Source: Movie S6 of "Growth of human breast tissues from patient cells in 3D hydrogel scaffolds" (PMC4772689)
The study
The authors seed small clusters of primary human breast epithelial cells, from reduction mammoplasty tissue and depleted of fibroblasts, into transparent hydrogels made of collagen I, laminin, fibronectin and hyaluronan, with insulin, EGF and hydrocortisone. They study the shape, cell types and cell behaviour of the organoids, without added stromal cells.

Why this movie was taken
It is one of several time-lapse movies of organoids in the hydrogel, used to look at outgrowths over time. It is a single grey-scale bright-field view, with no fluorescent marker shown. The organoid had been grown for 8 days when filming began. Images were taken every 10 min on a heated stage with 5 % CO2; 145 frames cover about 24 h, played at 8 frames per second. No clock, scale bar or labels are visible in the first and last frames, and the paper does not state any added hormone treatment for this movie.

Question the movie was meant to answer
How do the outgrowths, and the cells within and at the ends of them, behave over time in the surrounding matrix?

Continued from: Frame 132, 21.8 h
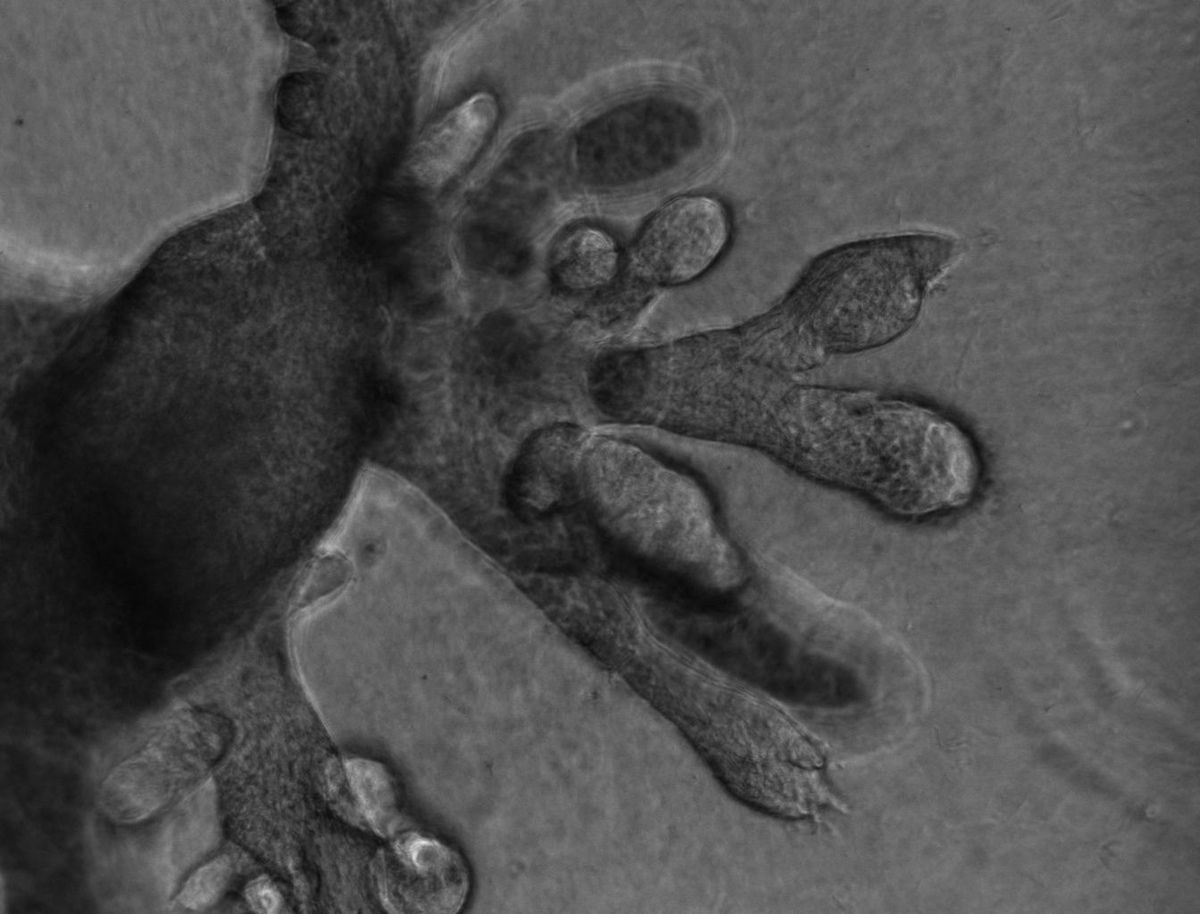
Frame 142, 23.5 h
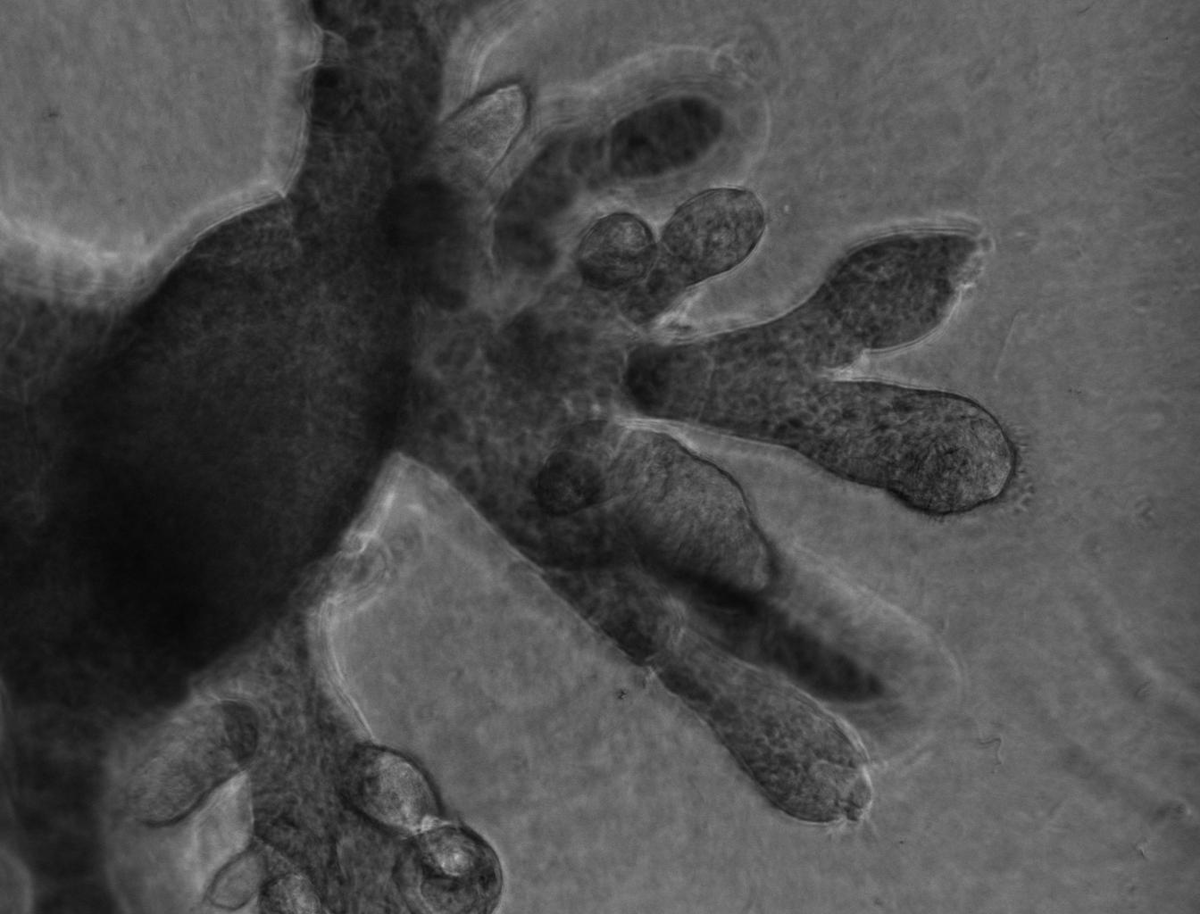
The buds grow quieter inside as the organoid holds its branch lengths: in both forked buds opposite flanks now slip past each other by only about 2 % of bud width per hour or less, and the lowest finger's weak slip has reversed. Focus drifts much as in earlier hours, so the loss of streaming is probably real. The fork's stalk, both tips and the main trunk shift by nearly the same amount, so no elongation is resolved.

The upper bud's fine process withdraws: a faint strand still links it to the speck ahead at 22.5 h, but by 23.2 h clear gel lies between them, while the broader sheet remains. At the lower bud, fine, hair-like projections fringe much of its rounded end, clearest at 23.5 h. They return as focus drifts, as at 20.2 h, so they probably belong to one depth; thin cell processes or matrix fibres under tension are likelier than debris. The lowest finger's splayed processes give way to a blunt end with a few points from about 23 h, by retraction or defocus. A small spur on its flank persists from about 22.7 h, supporting matrix contact behind the tip.

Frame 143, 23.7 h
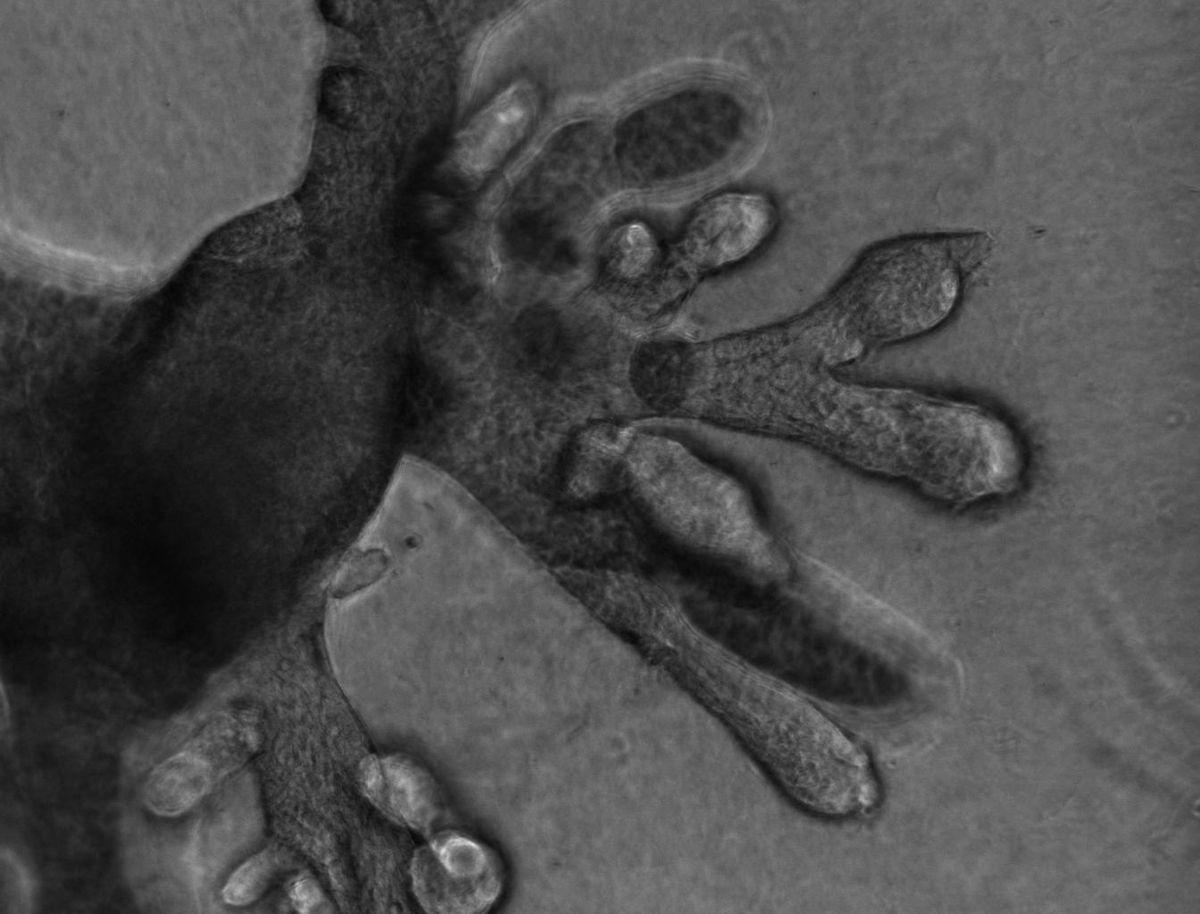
The epithelium did not remodel in these ten minutes. Focus was reset a fourth time, and the fork, trunk and lowest finger keep their lengths apart from a small shared shift.

The upper bud's tapered sheet is sharp again, with a ragged lower edge and the rounded bud behind it. Seen at all four resets over more than eight hours, it is a stable base, probably a few spread cells anchored in matrix. Its fine process is gone: the tip ends well short of the speck ahead, about as far from it as at 15.3 h, and the companion Movie S2 shows the same shortening. So this tip extended and withdrew within about five hours without moving the bud forward. The lower bud's fringe blurs into its dark rim, which fits projections confined to another depth.

The lowest finger now ends bluntly, with small bumps instead of splayed processes. Because this appears right after a reset, defocus alone explains it less well than before; those cells may have retracted, although this focal plane may differ. Its bud is also narrower than at 15.3 h. Fine lengthwise lines run along its shaft, possibly elongated basal cells or surface folds. A small knob beside the fork's cleft could be a bulging cell. No division is resolved.

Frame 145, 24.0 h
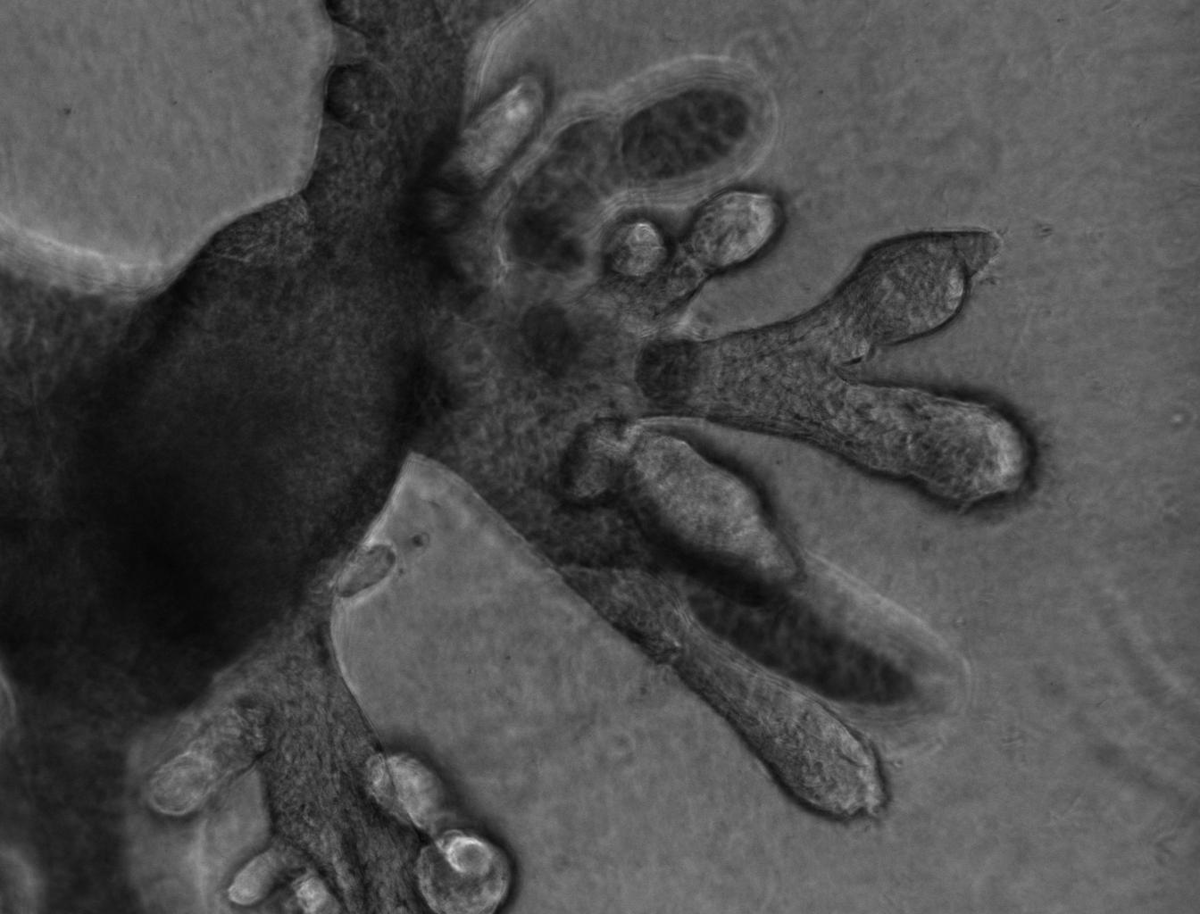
The organoid ends the movie with its branching architecture intact. Over these 20 minutes the trunk, fork, fingers and gel marks share a small shift, and no elongation is resolved. The upper bud keeps its tapered sheet, without the fine process it had sent out earlier, its outer edge reading slightly smoother as focus begins to drift. The lowest finger stays blunt with small end points, so retraction of its splayed processes remains possible but unproven. The knob beside the fork's cleft thins to a faint edge, making my bulging-cell suggestion less secure; it may be a fold of the cleft.

Across the day, these outgrowths behave as cohesive epithelium that is steady outside and mobile inside: cells stream around within the buds for hours and then quieten, and tip processes come and go, while branch lengths scarcely change. In other human mammary organoids such streaming arises when cells move faster than the tip can invade (PMC10903482). Division, adhesion and basal contractility probably continue too, but bright-field imaging cannot show them, and the repeated focus changes could hide slow growth.

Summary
Human breast epithelial cells have built a branched, cohesive tissue whose outline is steady while its cells move inside. Drift shared by organoid and gel accounts for most displacement over 24 h.

At 0 h the fork and fingers already exist, and no new branch is established afterwards. From about 1 to 5 h, cells on opposite flanks of the upper bud slip past each other. From 5 to 15 h increasing blur hides the cells, and points and bulges come and go, much of it through defocus. After the focus reset at 15.3 h, the lower bud circulates until about 20 h, and the upper bud, lowest finger and middle finger join from 18 h, at roughly 5–10 % of bud width per hour; by 22 h most are nearly still. The upper bud's tapered sheet is present at all resets (15.3, 18.2, 21.8, 23.7 h). It sends out a fine process at 18.5–19.3 h that withdraws between about 22 and 23.5 h. The lowest finger's splayed processes (18.2, 21.8 h) give way to a blunt end (23.7–24.0 h).

Between 0 and 24 h, the upper bud's point ends roughly a fifth farther from the cleft, whereas its sister bud is essentially unchanged. Most of that gain was present by 15.3 h; slow local extension and a fine edge coming into focus both remain possible.

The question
The movie answers it partly. The outgrowths behave as stable, collective epithelium: the fork persists from 0 to 24.0 h, and no cells are seen leaving to invade singly. Within the buds, groups of cells stream tipward on one flank relative to the other, in bouts lasting hours, whereas the stalk's sides move together at the stages where it can be followed. Tips differ: the upper bud keeps a tapered sheet with an extending and retracting process, the lower bud stays rounded with a fine fringe (clearest at 23.5 h), and the lowest finger changes its end. The authors' companion Movie S2, of this same organoid from 15.3 h onward, marks the upper bud's tip as a leader cell. Any elongation is small and uneven.

Single-cell fate is not answered. No division or death is resolved, cell types are unmarked, and defocus (8.2 h, for example) mimics rounding and swelling. Contact with matrix is probable, but pulling is not shown; the 3 % drawing-together of gel and tissue over the first five hours has no proven cause.

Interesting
1. Cells circulate in buds that do not lengthen. In other human mammary organoids, branch cells move collectively back and forth because they migrate faster than the tip invades, and alveoli rotate (PMC10903482). I am fairly confident of the streaming, since its direction differs between neighbouring buds and it fades while focus still drifts, but not of whether it is rotation or back-and-forth. Live nuclear labels in 3D would tell, and blocking matrix proteases or E-cadherin would test the mechanism.

2. The upper bud's leading process extends and withdraws without advancing the bud, while its sister on the same stalk has none. This could reflect different leading cells or local matrix. Confidence is good for the event, because Movie S2 shows it in another focal plane, and low for its cause. Membrane and actin labels, collagen reflection imaging and staining for basal and luminal keratins would test it.

3. Between 15.3 and 23.7 h the lowest finger's bud narrows by about a sixth and its outer part may lengthen by up to a tenth. Its cells may intercalate, and fine lengthwise lines along the shaft (23.7 h) could be elongated basal cells, surface folds or aligned matrix. Confidence is low, because the focal planes may differ. Z-stacks with gel beads and nuclear tracking, smooth-muscle actin, p63 and laminin staining, and blocking myosin would separate these.

